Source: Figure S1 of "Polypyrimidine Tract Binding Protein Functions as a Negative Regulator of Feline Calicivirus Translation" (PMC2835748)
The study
The authors ask what polypyrimidine tract binding protein (PTB), a host protein known to be mainly nuclear in uninfected cells, does during FCV infection. They test its binding to viral RNA, its effect on viral translation and growth, and its location in cells.

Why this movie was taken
To follow PTB in living cells during infection. Cat kidney cells (CRFK) were transfected with GFP-PTB (green) and 24 h later infected (m.o.i. 2) with a recombinant FCV that makes the viral LC protein fused to DsRed (red), so red reports viral protein made in infected cells. Live confocal imaging at 37°C and 5% CO2, one image every 5 min, channels collected separately. Three panels of the same field, not labelled but judged by colour: green channel left, red channel middle, merge right. A small colour bar sits at the lower right of each panel. No clock or scale bar is printed, and the file contains many repeated frames.

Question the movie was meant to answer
Does the location of GFP-PTB within cells change during FCV infection, and if so, how does this relate to the red viral signal?

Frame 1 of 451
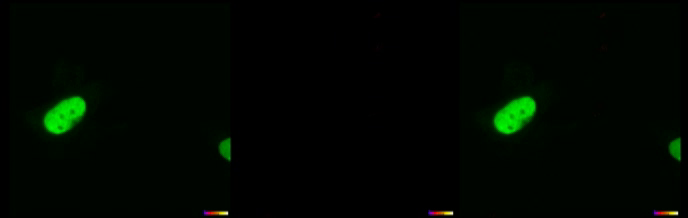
A cat kidney cell is holding almost all of its GFP-PTB in the nucleus, the usual home of this RNA-binding protein in uninfected cells. There PTB binds pyrimidine-rich stretches of new transcripts and regulates their splicing. It also carries import and export signals and shuttles, so this nuclear pool probably reflects import outpacing export rather than a fixed store. GFP-PTB fills the nucleoplasm but thins out in three round patches, most likely nucleoli, and only a trace of haze marks the surrounding cytoplasm. A second expressing nucleus lies partly out of view; untransfected neighbours may be present but would be invisible.

FCV, by contrast, is a positive-strand RNA virus that translates and copies its genome in the cytoplasm. A nuclear protein can therefore meet viral RNA only if it leaves the nucleus, or is caught there after synthesis and kept from import. The experiment asks whether that happens and when, relative to LC-DsRed, which reports viral protein synthesis. No LC-DsRed is detectable in either expressing cell; the few faint specks elsewhere cannot be assigned to infected cells. The cell is thus either uninfected or at an early stage, before enough LC-DsRed has been made, folded and matured to be seen, and its nucleus looks intact.

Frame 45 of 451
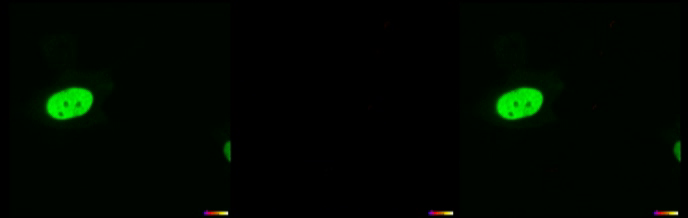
The infected culture still shows no step toward PTB release: the main cell keeps GFP-PTB in its nucleus, with the surrounding cytoplasmic haze barely above background, and no cell shows LC-DsRed that stands out from the specks. Import is apparently still outpacing export, and the nuclear envelope is retaining its contents. Missing LC-DsRed does not rule out early viral translation, since DsRed matures slowly.

The cell is nevertheless active. Its nucleus gradually turns by roughly 25 degrees, and the three probable nucleoli turn with it, keeping their spacing, so the nucleus moves as a nearly rigid body. Its indented side also smooths out. Microtubule motors and actin forces acting through nucleus-cytoskeleton links probably drive this, as in other cultured cells, and nothing here ties it to infection. The second nucleus slips further out of view.

Part of the haze described earlier as cytoplasm is probably the nucleus of a weakly expressing neighbour, because it moves away from the main nucleus.

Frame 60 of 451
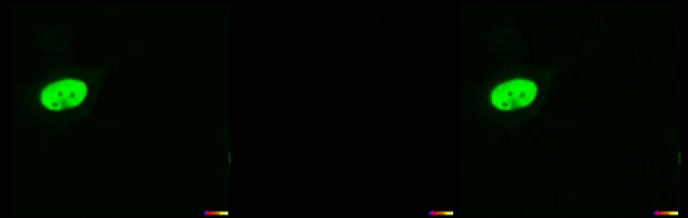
The main cell is migrating or reshaping with its GFP-PTB still imported and retained: the nucleus keeps its size and sharp boundary, and LC-DsRed remains undetectable. Nuclear rotation has nearly stopped. The nucleus instead shifts steadily toward the faint neighbour by roughly a quarter of its length, carrying its three probable nucleoli along. The partly hidden nucleus moves the other way and almost leaves view, so stage drift alone cannot explain both movements.

A trace of cytoplasmic GFP-PTB now outlines an angular cell body with a tapered corner, as expected for a spread, adherent cell rather than one rounding up. The outline is slightly clearer than before, but so dim that a change in shape or focal height could explain it; it is not evidence of PTB export.

A dimmer patch develops at the nuclear edge between two nucleoli. A shallow fold or tilt of the envelope probably causes it, since no matching GFP-PTB accumulates outside.

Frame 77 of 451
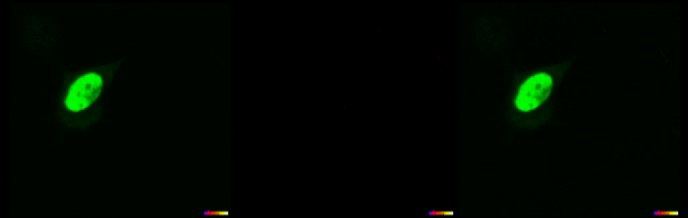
The cell has probably released an adhesion on one side and recoiled toward its tapered process. Cytoplasmic GFP-PTB outlines this process and another lobe more clearly, while the nucleus at first only wobbles. Then, within about 15 minutes at most, the nucleus swings by some 30 degrees, aligns with the process, narrows and moves away from the faint neighbour. The process tip stays nearly in place while the cytoplasm behind the nucleus draws in, as expected if actomyosin tension pulls a detached rear toward an anchored front. Earlier retraction caused by infection remains possible, but LC-DsRed is still undetectable.

GFP-PTB remains sharply enclosed in the nucleus. The surrounding trace is slightly brighter, but a contracting, thicker cell would do that without export. The dim nuclear patch persists, turns with the nucleus and broadens along one side, blurring the nucleolar pattern; this supports a fold or tilt, although local PTB depletion is not excluded.

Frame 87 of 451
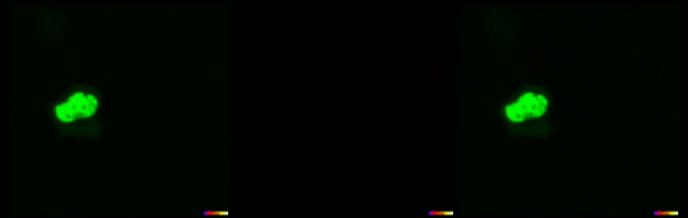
The cell has lost the anchor of its tapered process, so my earlier reading of that process as a stable front no longer holds. Between two consecutive images the process pulls in and the nucleus swings back by about 25 degrees. In the same step its smooth oval buckles into a lobed shape.

The nuclear lamina probably wrinkles because the spread cell's tension is no longer stretching it, or because contracting actomyosin or the microtubule-organizing centre presses on it. The indentations then deepen more slowly, adding a notch at one end, while cytoplasm gathers in a compact lobe beside the nucleus. The dim patch ends as an indentation at the nuclear edge, favouring a fold over local PTB loss.

Retraction and nuclear lobing could be early cytopathic effects of FCV, but ordinary motility remains possible and LC-DsRed is still undetectable. GFP-PTB stays sharply confined around its dark, probable nucleoli, so the nucleus is deforming without visibly leaking or exporting it.

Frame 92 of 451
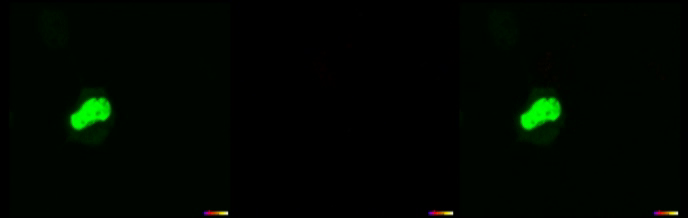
A neighbouring cell without visible GFP-PTB may be starting to accumulate LC-DsRed. A faint, grainy signal just beyond the main cell gathers in the same place over successive images, unlike the earlier isolated specks. It is barely above background, so it needs confirmation. If real, viral translation is under way in this culture, but the main cell itself still shows no LC-DsRed.

The main cell keeps moving and contracting. Its nucleus jumps about a third of its length and tilts more steeply, then bends into a waisted bean as one side hollows. Its outline now covers about a quarter less area than the spread nucleus of frame 60. The former dim patch gives way to this hollow, further supporting a fold. The faint neighbour barely shifts, so cellular forces, probably actomyosin and microtubule motors, drive the movement.

Cytoplasmic GFP-PTB now outlines compact lobes on both sides of the nucleus and is about twice as bright as at the start, though still far below the nucleus. A thicker, less spread cell probably explains this; slight export remains possible. Much of the compacting nucleus is now at the top of the display range, so a small loss of nuclear PTB could not be seen.

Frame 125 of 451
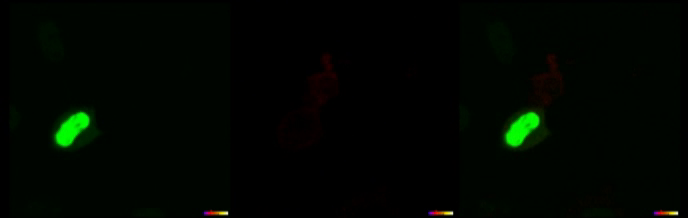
The main cell is now infected and making viral protein: LC-DsRed first appears as a trace just past the middle of this interval, then forms a dim ring around its nucleus. Cytoplasmic translation would give this pattern. GFP bleed-through would instead be strongest over the nucleus, where the ring is darkest, and the same bright nucleus gave no such signal before. The suspected infection of the neighbour without visible GFP-PTB is also confirmed, as its LC-DsRed rises roughly 40 minutes earlier, first in clumps and then outlining a small, irregular cell body with a narrow projection. The two cells are probably at different stages of infection.

GFP-PTB remains overwhelmingly nuclear in the main cell, so detectable LC-DsRed precedes any obvious relocation. The dim cytoplasmic pool is slightly brighter, as expected while the cell draws in; small-scale export is still possible.

The main cell's cytoplasm leaves a tapered lobe on the nucleus's hollow side. The nucleus turns steeper and narrows, then partly straightens into a smoother rod, and its outline keeps shrinking, to over a third below its spread size. A flattened nucleus rounding up as cell tension falls would do this, though condensation could contribute. Contraction continues, and infection is now a more plausible contributor, although motility could still explain it.

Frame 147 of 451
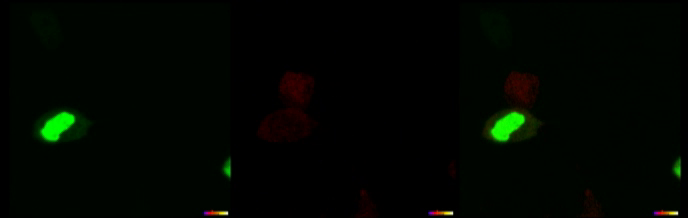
Viral protein is accumulating in both infected cells, and the neighbour without visible GFP-PTB is now rounding up. It first draws in its narrow projection, becomes a wedge, then compacts into a small, blunt body as LC-DsRed brightens and fills its darker centre. Loss of adhesion with actomyosin contraction probably drives this, as in FCV cytopathic effect. Some of the brightening may come from the cell thickening, and cytoplasm now overlying the nucleus could explain the filled centre.

The main cell lags, but its LC-DsRed distribution changes. The ring around the nucleus fills in until the nuclear region is as bright as the cytoplasm beside it, so the early exclusion from the nucleus has gone. LC-DsRed or a DsRed-bearing fragment may be entering the nucleus, or cytoplasm may overlie the compact nucleus. GFP bleed-through is an unlikely main cause, because this equally bright nucleus gave no signal before infection showed.

Nuclear GFP-PTB remains far brighter than the cytoplasmic trace and sharply bounded, so substantial relocation has not followed viral protein synthesis yet. The nucleus turns flatter and stays notched. Its tapered lobe extends and withdraws, so my earlier reading of steady contraction was too simple.

Another LC-DsRed-positive cell and a separate GFP-PTB-expressing cell enter at the edges, too incompletely to judge PTB location.

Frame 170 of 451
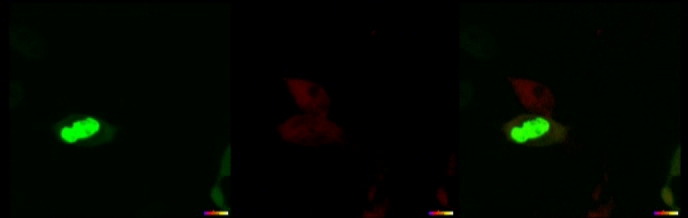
In the main cell LC-DsRed is now brighter over the nucleus than in the cytoplasm around it, by about half, reversing the ring seen when it first appeared. Its pattern partly follows that of nuclear GFP-PTB. LC in FCV-infected cells is reported in the cytoplasm and at the cell edge [PMC12455940], so nuclear signal would mean that the fusion, or DsRed cut from it, passes into the nucleus; overlying cytoplasm is a weaker alternative, and steady GFP bleed-through cannot explain a rising signal.

The cell still retains PTB while LC-DsRed rises by about half or more, so abundant viral protein alone is not enough to empty the nucleus. The nuclear notch deepens into a waist, probably through cytoskeletal force or a weakened lamina. Darker patches, probably nucleoli, reappear late; a focal change or slightly less surrounding PTB could expose them.

The partly visible GFP-PTB cell at the edge gives no safe evidence of relocation. Its bright nucleus shrinks to a spot at the border and slips out of view within a few images, leaving a dimmer, even cytoplasm that overlaps LC-DsRed and stretches into a narrow neck and lobe. That cytoplasm does hold some GFP-PTB.

The infected neighbour without visible GFP-PTB regains a pointed end, so its earlier rounding was reversible rather than terminal. An eccentric dark hole opens in its LC-DsRed, either a vacuole or part of the nucleus; it looks small for a whole nucleus.

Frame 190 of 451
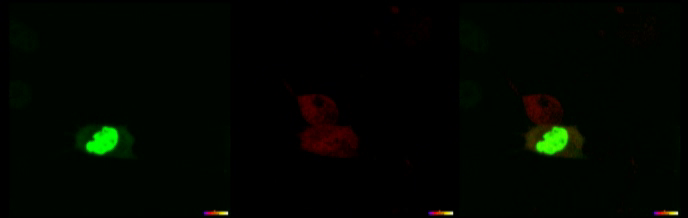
The main infected cell is shifting and re-spreading while still holding GFP-PTB in its nucleus. Its tapered lobe first becomes a blunt, square-ended extension. The nucleus then turns steeper, shortens and moves the same way, and cytoplasm broadens into angular corners around it. Those corners suggest surviving adhesions under actomyosin tension, so this is not terminal rounding. The nucleus gains extra dents, probably from cytoskeletal pressure or a weakened lamina, but its edge stays sharp. Cytoplasmic GFP-PTB is perhaps slightly clearer, with no convincing nuclear loss, although a bright nucleus at the limit of the display could hide one.

LC-DsRed keeps rising, by roughly 60% in this cell, and stays brighter over the nucleus than beside it, so viral protein accumulates steadily without any matching step in PTB location.

The infected neighbour moves along with it, touching it, and its pointed end draws out into a thin thread, probably a retraction fibre left by a still-anchored tip. Its eccentric hole persists, so it is a lasting structure, though vacuole or nucleus remains open.

The edge cell leaves view with its nucleus still unseen. Faint, grainy LC-DsRed gathers at the far edge, possibly another infected cell.

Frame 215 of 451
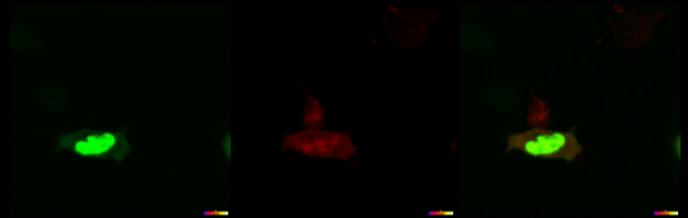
The main infected cell is re-spreading under tension while its nucleus still holds GFP-PTB. It draws out a tapered process at one end and sharp corners at the other, and its nucleus turns flatter, lengthens and keeps a deep indentation. Surviving adhesions pulling on the cytoskeleton probably stretch both. Cytoplasmic GFP-PTB is only slightly clearer, with no matching nuclear loss visible.

LC-DsRed rises mainly over the nucleus, which is now about twice as bright as the cytoplasm beside it and carries the same outline and dents as nuclear GFP-PTB. That favours viral protein, or a DsRed fragment of it, gathering inside the nucleus over cytoplasm lying above it. GFP bleed-through cannot explain the growth, because GFP-PTB changes little. Material is thus probably crossing into the nucleus before any bulk PTB comes out.

The infected neighbour without visible GFP-PTB is further along. It shrinks slowly at first, then quickly to a narrow, grainy remnant as its eccentric hole disappears, consistent with FCV cytopathic collapse, though detachment from the focal plane could contribute. The hole was therefore less lasting than I suggested.

The suspected distant infection is now confirmed by a rounded, LC-DsRed-positive body with small peripheral blobs. Meanwhile a second weak GFP-PTB expresser, which came in from the edge of the field, migrates toward the main cell without detectable LC-DsRed; the first stays behind.

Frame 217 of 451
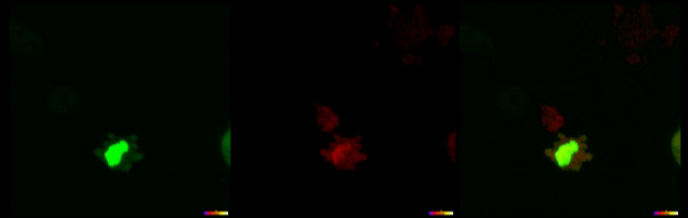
The main infected cell has abruptly lost its spread anchorage and begun to bleb, the clearest sign so far of FCV cytopathic effect. Within about 10 minutes at most, its tapered process and corners are gone, the cell body contracts, and rounded protrusions ring it. Actomyosin contraction probably drives cytoplasm outward where the membrane detaches from its cortex. FCV triggers caspase-dependent apoptosis in cultured cat cells, so apoptotic blebbing is likely, though the movie has no caspase marker.

The nucleus swings steeper, shortens and becomes a compact, waisted body, with its darker nucleolar patches masked. Collapse of cytoskeletal tension or early condensation could do this. GFP-PTB nevertheless stays sharply nuclear; the blebs carry only the existing dim cytoplasmic pool along with LC-DsRed. Blebbing therefore precedes any bulk PTB release.

The infected neighbour separates from the main cell as their contact gives way. The distant infected cell now shows larger, separate LC-DsRed-positive blobs, suggesting blebbing or fragmentation there too. The cell at the edge contains both signals but remains too incomplete to judge PTB location.

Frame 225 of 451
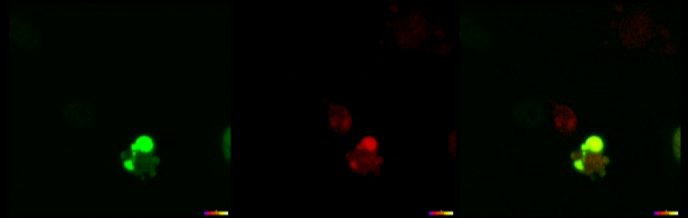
The main cell's nucleus is breaking apart, probably as apoptotic karyorrhexis: in other apoptotic cells, caspases cut the lamins and actomyosin pulls the weakened nucleus into pieces [PMC8508646]. Over three image steps, roughly 15 minutes, GFP-PTB first clears unevenly from one end, leaving a wedge. The rest then rounds up at the opposite pole with a beaded strip along the cell's side, and finally separates into a smooth sphere, a smaller fragment and tiny beads between.

This is the first clear redistribution of PTB here, but most remains packed in fragments. The still-blebbing cytoplasm stays dim, yet its GFP-PTB rises by about a third, so some may be escaping as the nucleus reshapes; the contracting cell could also concentrate it. LC-DsRed is strongest in the sphere. It was already brighter over the nucleus than in the cytoplasm, so the sphere probably carries that nuclear pool with it, concentrated by condensation, and fresh entry through a failed envelope is not required.

The infected neighbour becomes a smoother teardrop still trailing a fibre, so calling it a collapsed remnant was premature. The faint expressers show no nuclear breakup.

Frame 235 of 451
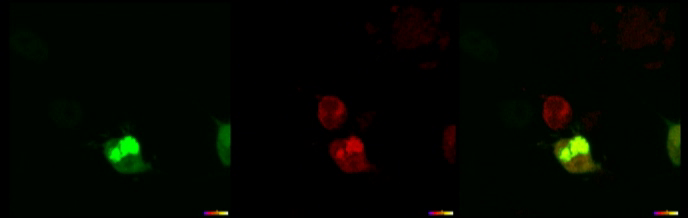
The main cell has stopped vigorous blebbing and is partly re-spreading, although its nucleus remains in pieces. The blebs smooth away first, probably as a new actomyosin cortex forms under their membrane and pulls them in; then a tapered corner and fine threads appear, suggesting surviving adhesions. My apoptosis reading still fits the nuclear breakup, but the blebbing was not terminal.

The smooth PTB-filled sphere merges with its adjoining bead, and both large fragments become scalloped, like clustered granules. Further nuclear fragmentation or clumping chromatin within a weakened envelope could cause this. Cytoplasmic GFP-PTB is now modestly brighter around a darker round area, perhaps a vacuole. Leakage from fragments is plausible, although most PTB remains packed in them.

The infected neighbour swells into a rounder, brighter body, so it is still a substantial cell; continued synthesis or a focal change could raise its LC-DsRed. The edge cell shows fairly even GFP-PTB alongside LC-DsRed, supporting possible relocation, but its nucleus cannot be delimited.

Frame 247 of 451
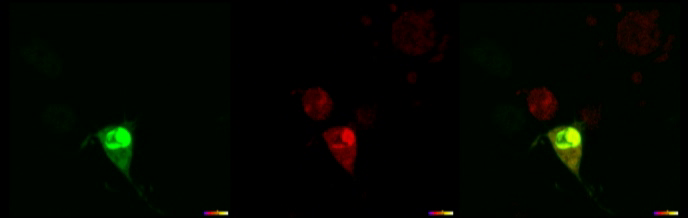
The main cell is rebuilding a spread shape, and its PTB-filled fragments are coming back together, which argues against my reading of terminal karyorrhexis. The two masses join into one scalloped body that rounds up around dark gaps, then resolves into a smooth sphere set against a ring. The pieces may have been lobes of a single nucleus linked outside the focal plane, or fragments that fused or were pressed together; either way, the nucleus has not regained normal structure.

The cell body tapers from a blunt corner into a triangle that pulls out a long, beaded thread, with a second process at another corner. Surviving adhesions under actomyosin tension probably stretch it.

Cytoplasmic GFP-PTB is now clear and fairly even alongside LC-DsRed, and gains on it slightly, so a change in cell thickness alone does not explain the rise; the dark round area fades. Leakage, export or reduced import is increasingly plausible, though most PTB remains in the nuclear body. LC-DsRed still peaks in the sphere and is low in the gaps beside it, so the two proteins are condensing together rather than simply filling the compartment.

The infected neighbour stays rounded and drifts alongside at about the same distance, trailing its fibre, while the edge cell leaves view, its relocation unresolved.

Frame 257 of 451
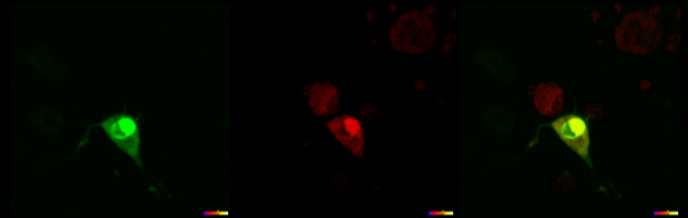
The main cell's nuclear body is consolidating. The PTB-filled sphere becomes a dense cap within one smooth, rounded outline, and the ring's separate gaps merge into a broad PTB-poor crescent. This favours a single remodelled nucleus with segregated contents over independent fragments, though two pressed-together pieces remain possible. The crescent is still richer in PTB than the cytoplasm but holds less LC-DsRed than it, so this part of the compartment has not mixed freely with the cytoplasm; the surrounding rim shows no such LC-DsRed deficit. The cap's LC-DsRed keeps rising while the cytoplasmic signal falls slightly, which fits true accumulation or condensation better than bleed-through alone.

Cytoplasmic GFP-PTB persists and gains about a quarter relative to LC-DsRed, which a change in thickness or focus would not produce. Slow leakage, export or reduced import fits; the nuclear body still holds far more.

The cell creeps slightly closer to the infected neighbour. One side process straightens into a long, bent thread, while the opposite tail thins to beads, as expected when a cell under tension pulls away from remaining adhesions. The neighbour stays rounded and shortens its fibre. A very faint LC-DsRed patch appears beyond the tail; its origin is unclear.

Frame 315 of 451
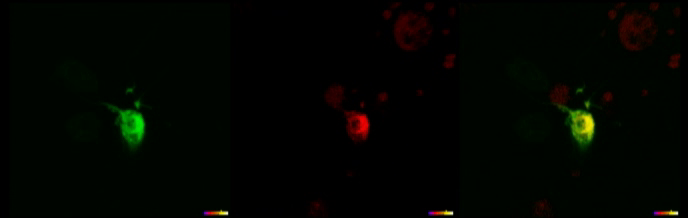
The main cell is losing the confinement of GFP-PTB to its nuclear body, the clearest relocation so far. The body's sharp rim blurs first, while the dense cap persists and the cytoplasm brightens. The cap then breaks down into a bright crescent beside a dark hole, as PTB becomes strong throughout the cytoplasm, although the remaining dense area is still about twice the typical level of the cell body. The hole excludes both proteins and follows on from the crescent low in LC-DsRed, so it is probably a remnant of that nuclear region rather than a new vacuole.

A damaged envelope could release PTB this way, but so could export or blocked import, and a blurred rim cannot choose between them. In this study's companion movie, GFP-PTB spreads through the cytoplasm of two cells over roughly two to three hours while a nuclear-targeted DsRed stays confined, so relocation need not mean a wholesale breach; a leak that spares larger or bound proteins remains possible. PTB also moves to the cytoplasm in drug-induced apoptosis of other cells [PMC3857619]. Here relocation comes hours after LC-DsRed appears and accompanies cell deterioration; contraction also concentrates the cytoplasmic pool.

The cell withdraws its tail and compacts, leaving PTB-containing fragments of its side processes. The infected neighbour briefly presses against it, then shrinks and dims, perhaps leaking protein or leaving focus. The distant infected cell develops round dark holes, probably vacuoles. The weak expressers, without detectable LC-DsRed, show no comparable breakdown.

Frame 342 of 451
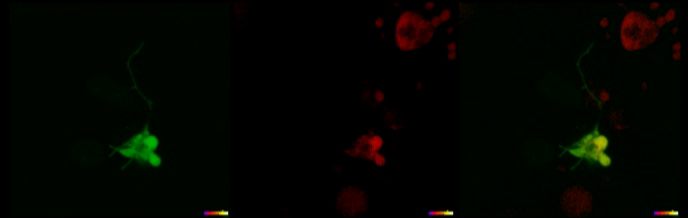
The main cell no longer keeps GFP-PTB in one recognisable nucleus; the protein is now spread through a deteriorating body. In the first half of the interval the cell seems to shrink and dim as its dark hole closes, but GFP-PTB and LC-DsRed both fall to a third or less and then recover, while the distant cell does not dim. The cell has therefore probably risen partly out of the focal plane and come back, as a poorly attached cell would, with real contraction contributing; the dimming is not PTB loss.

In that plane its densest contents resolve into two rounded lobes rich in both proteins. These could be nuclear fragments or thick blebs holding mixed contents. Relocation persists, and whether PTB left through a failed envelope, by export or by blocked import remains undecided.

The cell then broadens quickly into an angular shape with short processes, the two lobes bulging from one side. Part of this is return to focus, but the drawn-out processes show that some adhesions and cytoskeleton still work. The fragments I called abandoned belong to a long process that reconnects visibly to the cell and straightens, probably under tension.

The infected neighbour fades to grainy traces, from lysis or leaving focus. The distant infected cell changes from round to angular, then teardrop-shaped, as its holes become less distinct, and brightens gradually; new synthesis, rounding or a focal shift could explain that. Another rounded infected cell appears late.

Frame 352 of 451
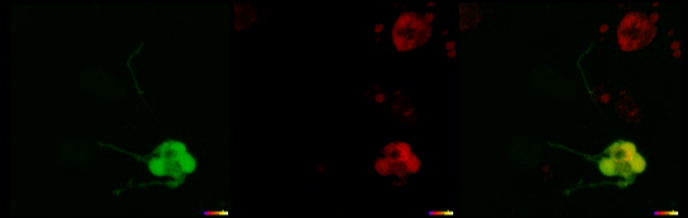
The main cell is detaching and rounding into a cluster of swollen lobes, with GFP-PTB still spread through its body and no recognisable nucleus. The wedge of cytoplasm opposite the two existing lobes fills out and rounds into a third, also rich in GFP-PTB and LC-DsRed. That origin favours large blebs holding mixed contents over nuclear fragments, the other option I left open. Actomyosin pressure and a weakened cortex probably inflate them. A central region low in both proteins becomes a small, sharper hole, perhaps a vacuole or nuclear remnant. Both signals rise together as the body thickens, so brightness alone does not show new synthesis.

The body then moves away from its long process, whose link thins until no connection is visible, while another process stretches as if still anchored. A third strand swings in from out of view and meets the cell's underside; its origin is unclear.

The rounded infected cell nearby fades, while the grainy traces left by the infected neighbour strengthen slightly, so focal changes remain likely and lysis is unproven.

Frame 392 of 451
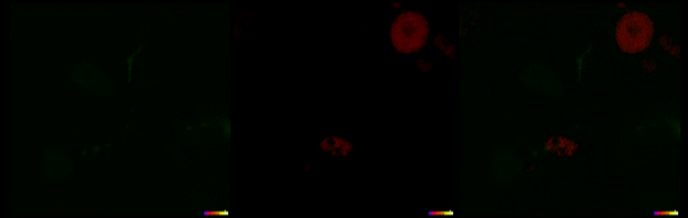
The main cell has almost certainly detached. Its body disappears between two consecutive images, leaving GFP-PTB in anchored processes and a blurred haze where they converge. That haze, still joined to one process for a time, favours a tethered body lifting out of focus, though lysis could also empty it. A soft GFP-PTB sphere later comes into focus at the end of a faint arc leading back to that anchor point, with sparse clumps of LC-DsRed in one image, then slides to the edge. It is probably the detached cell on its tether, or a large piece of it. GFP-PTB fills it without a separate nucleus, though its blur limits that reading.

The abandoned processes then fail. One straightens, loses its link to the haze and breaks into beads, probably as its cytoskeleton disassembles and membrane tension pinches the tube. The other bends, then shortens.

The distant infected cell rounds into a smooth, LC-DsRed-filled sphere around a small dark centre, consistent with advancing cytopathic effect. A grainy LC-DsRed body without visible GFP-PTB appears late beside the beads, probably a loose cell or debris settling. The weak expressers keep their faint nuclei and show no LC-DsRed, so this collapse is not culture-wide.

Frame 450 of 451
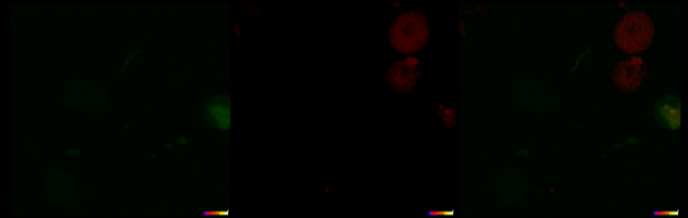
The culture is in late cytopathic effect, and the best-seen infected GFP-PTB body no longer shows the clean nuclear confinement seen at the start. A soft, rounded body enters at the edge and then repeatedly shifts partly out of view. GFP-PTB spreads across it around a denser core that overlaps clumps of LC-DsRed. This fits a dying infected cell with failed nuclear confinement, but the core could be a residual nucleus. It comes in near where the tethered sphere left, so it may be the detached main cell, though I cannot prove it.

A second, smoother GFP-PTB body without detectable LC-DsRed drifts quickly past the edge and comes back into view once. It could be a detached nucleus, a cell fragment or an uninfected floating cell; it shows that not every displaced GFP-PTB body carries visible viral protein.

The distant infected sphere persists, its dark centre fading slightly. Beside it a second grainy LC-DsRed cell, without visible GFP-PTB, comes into view around a dark hole and gains a blob at their contact, perhaps a bleb. Settling into focus could explain its brightening. The loose grainy body fades and returns several times before it disappears, so it is floating in and out of focus rather than breaking down.

Abandoned processes remain as a thin, wavy strand and drifting PTB-containing fragments. The two weak expressers keep faint nuclei without LC-DsRed, so among attached cells PTB loss still tracks with infection and deterioration.

